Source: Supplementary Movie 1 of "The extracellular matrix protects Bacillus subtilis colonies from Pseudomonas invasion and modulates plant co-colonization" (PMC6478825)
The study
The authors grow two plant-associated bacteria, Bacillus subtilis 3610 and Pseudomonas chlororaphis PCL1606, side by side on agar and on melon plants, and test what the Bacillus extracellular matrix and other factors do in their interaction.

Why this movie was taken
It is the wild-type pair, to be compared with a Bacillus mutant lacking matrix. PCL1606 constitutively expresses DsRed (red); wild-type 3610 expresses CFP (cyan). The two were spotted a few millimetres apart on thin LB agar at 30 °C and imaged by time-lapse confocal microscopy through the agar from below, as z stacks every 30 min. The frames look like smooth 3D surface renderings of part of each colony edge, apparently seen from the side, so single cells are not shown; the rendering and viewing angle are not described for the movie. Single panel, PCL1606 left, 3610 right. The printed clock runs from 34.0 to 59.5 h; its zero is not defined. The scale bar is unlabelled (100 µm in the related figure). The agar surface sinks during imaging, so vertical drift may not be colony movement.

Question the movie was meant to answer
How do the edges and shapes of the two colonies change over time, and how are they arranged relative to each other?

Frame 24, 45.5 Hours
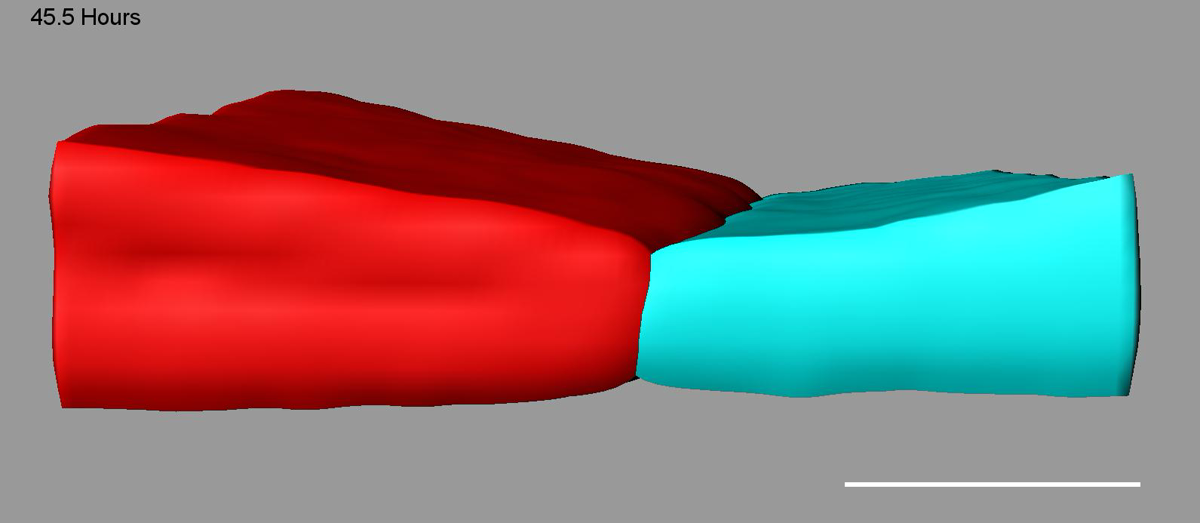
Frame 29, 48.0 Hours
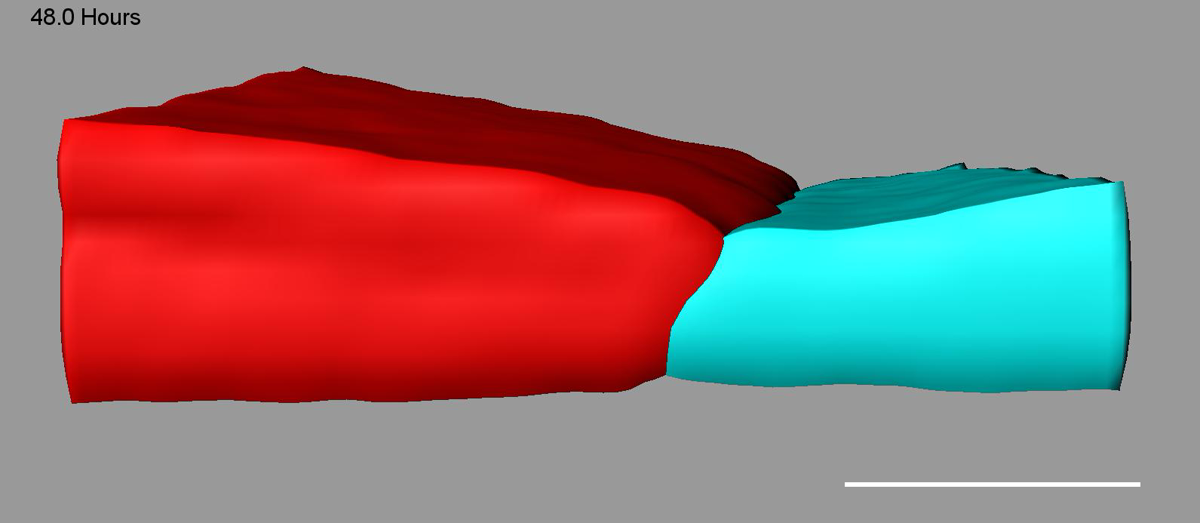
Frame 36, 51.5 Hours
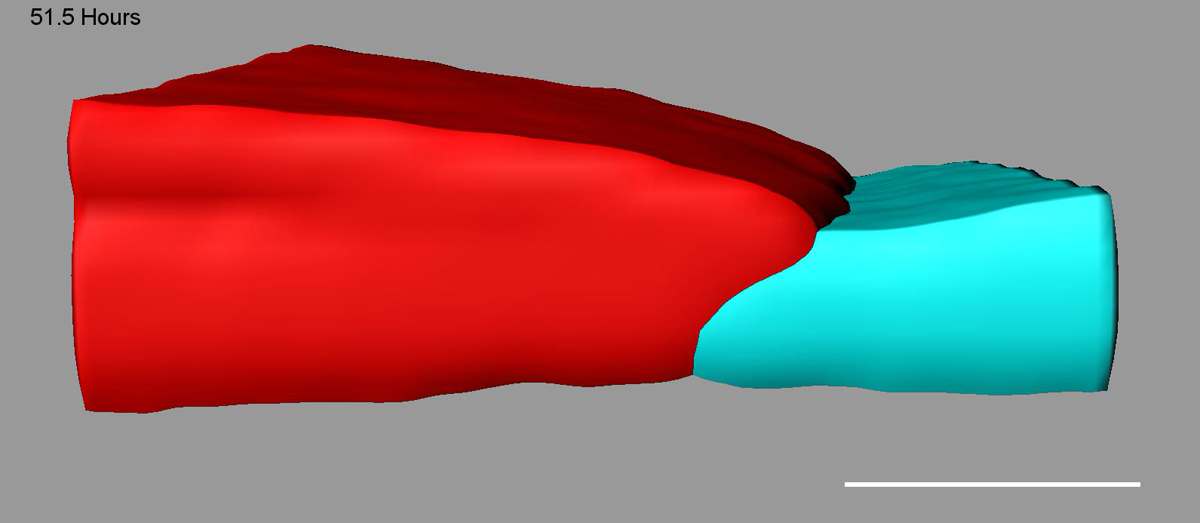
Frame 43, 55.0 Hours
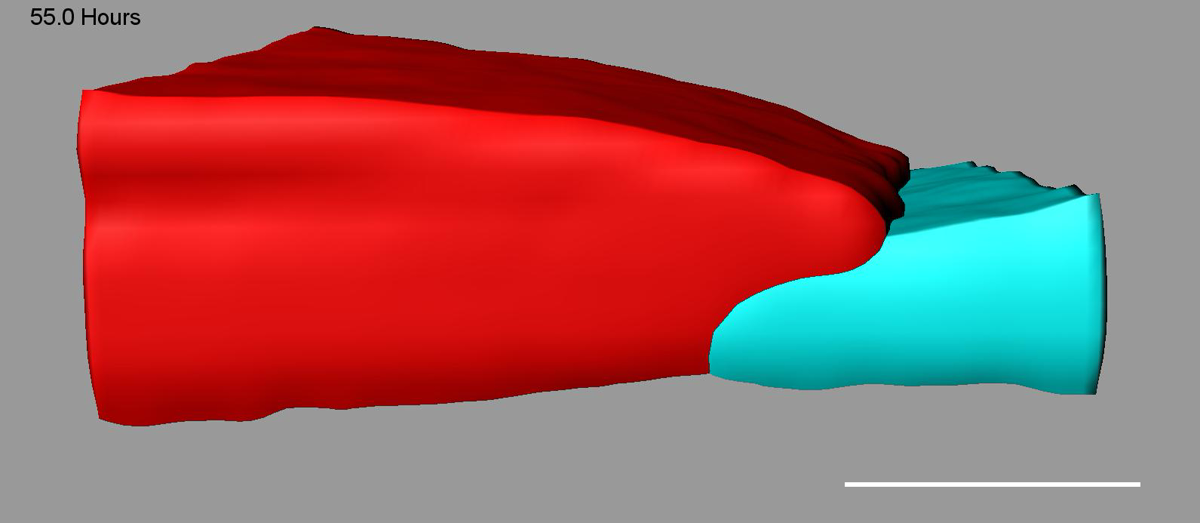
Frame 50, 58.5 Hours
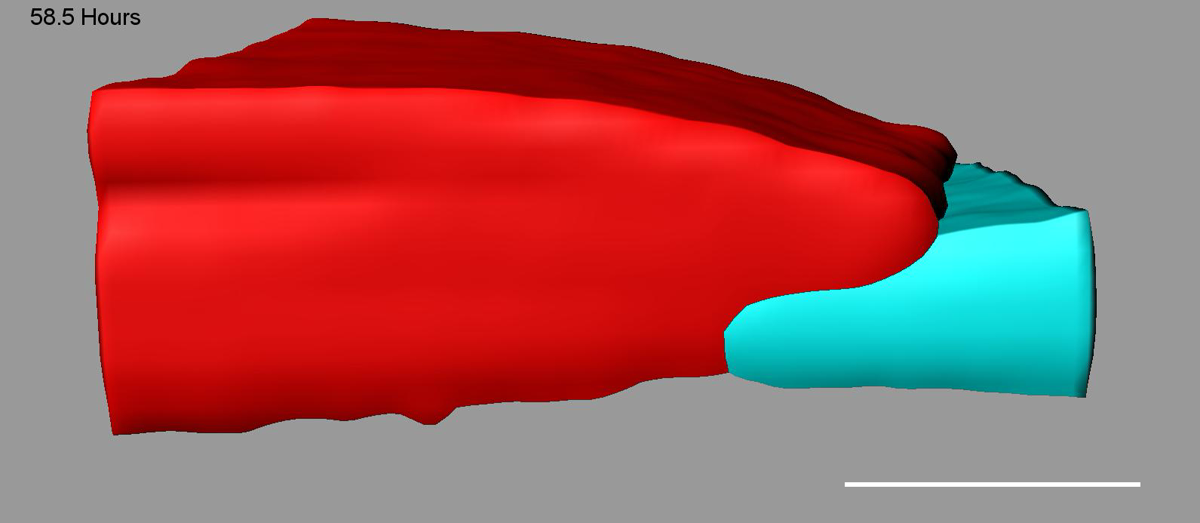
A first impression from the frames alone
Bacillus yields by depth: its upper layers are replaced while a basal foot stays pinned and becomes a buried shelf. Seen: the contact face is nearly vertical until about 44 h. It then tilts and becomes S-shaped, and the upper Pseudomonas front reaches nearly 80 µm (if the bar is 100 µm) beyond a base that almost stops after about 53 h. The nose does not ride over an intact colony. It occupies depth that Bacillus filled before, and a sharply bounded shelf about 30 µm thick remains beneath it. Established: Bacillus matrix helps cells cohere and adhere, and oxygen is usually richest at the air side of a colony. Inference: either basal Bacillus is better anchored or richer in matrix, or Pseudomonas grows or moves faster in the upper layers. If the upper side of the rendering is really the agar side, the reading inverts and Pseudomonas undercuts Bacillus along the agar.

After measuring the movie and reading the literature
Pseudomonas replaces upper Bacillus, leaving a basal shelf
In one movie of one contact, the Pseudomonas front keeps advancing through the upper part of the Bacillus colony for about 15 hours while the boundary near the agar slows to a crawl, leaving a thin tongue of Bacillus signal underneath.

First, what is missing: this is one wild-type contact in one movie, shown as thresholded surfaces. Raw stacks after 50 h, a second wild-type position, and spore, death, oxygen or matrix signals by depth are not available, so every cause below is inference.

When the colonies press together they meet along an almost upright wall. Until 44.5 h all usable depths move together at about 5-6 µm/h. Then the wall tilts. From 49 h the upper front advances at 7-8 µm/h and the base at about 1.6 µm/h, after allowing for the shrinking view. With the raw scale bar the base moves 0.1-0.3 µm/h measured from the left border and 2.2-2.4 from the right, so slowing is sound but 'pinned' is not. By 59.5 h the upper front stands about 80-86 µm beyond the foot.

The first reader was right that Pseudomonas takes over depth Bacillus had filled. At a fixed place Bacillus signal drops from 52-58 to 30 µm as the nose arrives. Cyan cut-face area roughly halves at every threshold tried, with no pile-up ahead.

The suggested cause fares less well. The matrix mutant also keeps a basal layer for hours under red, so matrix is not required for that. I favour ordinary overgrowth in the better oxygenated top, perhaps helped by sporulation: about 95% of wild-type Bacillus has sporulated at the contact zone by 48 h, and spores gather at colony tops. Evidence against that addition comes from the same figure. Bacillus away from the contact is also about 78% sporulated, and contact-zone counts rise after 48 h. I lowered its probability accordingly.

Orientation is reasonably settled, agar below. The same raw slices carry the main warning: at 44.5 and 49.5 h they show thin wedges rather than the tall blunt contact of the rendering. They may be another position and end before the shelf forms, but rendering could enlarge the nose, and shelf thickness should not be trusted.

The nearest paper is the source itself. It reports 'a subtle and slow growth of PCL1606 over 3610' and prints the S-shaped interface, yet measures one edge per colony and describes retained integrity; top views look intact to 96 h. What is left is a depth-resolved description of a reported overgrowth, in one contact.

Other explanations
1. BASAL ANCHORING OR RICHER BASAL MATRIX, about 12%. For: base slows. Against (1 of 1 mutant movies): Movie 2 keeps basal cyan under red without matrix (at 55% of the field cyan top about 42, 28, 26, 21, 15 µm, frames 58-82); it later nearly vanishes, so matrix could still prolong the foot. No matrix reporter.
2. OPTICAL OR RENDERING EFFECT (red glow, axial blur, overlapping surfaces hiding cyan, smoothing), about 25% as main cause and a likely partial contributor. For: Fig. 3a raw slices at 2670 and 2970 min show thin tapering wedges, not a ~50 µm blunt contact; at 2970 min only a hint of faint red above the cyan tip; panel a ends before the shelf matures and may be another position. Against: full-thickness cyan is detected away from the contact; the line was vertical for hours; red rises above cyan.
3. DSRED DIM AT THE BASE (poor oxygen for maturation, or attenuation), about 10%. Raw slices show a dark lower band in thick red; but cyan is positively present in the foot.
4. INVERTED ORIENTATION, below 5%.
5. DRIFT OR SHRINKING VIEW as cause of the tilt: rejected, since depths diverge under both scales and from both borders. It does affect absolute foot speed.

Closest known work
Nearest: PMC6478825 (source, opened), which reports the overgrowth and prints the shelf. Left as new: speed by depth, replacement of formerly Bacillus-filled depth, about half the cyan cut-face area lost, in 1 contact.
PMC10100999 (keyword passages): same pair by abstract, Tse1 triggers sporulation; no vertical interface in what I read.
PMC8333196 (passages): P. chlororaphis versus B. amyloliquefaciens, Pseudomonas growing past the area first colonised by a bacillaene mutant at 25-30 µm/h; in-plane edges.
PMC7031267 (passages): most spores at the top of B. subtilis biofilms; no competitor.
PMC5515258 (passages): B. subtilis engulfs and covers B. simplex; opposite role.
PMC13505184 (search abstract only): phenazine effect on B. subtilis.
Eight searches gave no depth-resolved interface of this pair; limited, not proof of absence.

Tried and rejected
Simple drift, repeated frames and inverted orientation: rejected. Pushing of Bacillus to the right: no thickening, but out-of-plane movement is open. Frame 37 automated nose (390 µm) was a segmentation error and unused. A check's 'any red' and 'cut-face nose' columns are invalid (they jump between 343 and 394 µm) and unused; only the back-top column is smooth. A check rows at 44.5 h for high thresholds, and threshold 190, caught the free Bacillus top and are unused for speed. Movie 2's column at 85% has a wrong baseline, probably from the scale bar. Thinning ahead of the nose: two column definitions give about 9% and 16%, kept as weak.

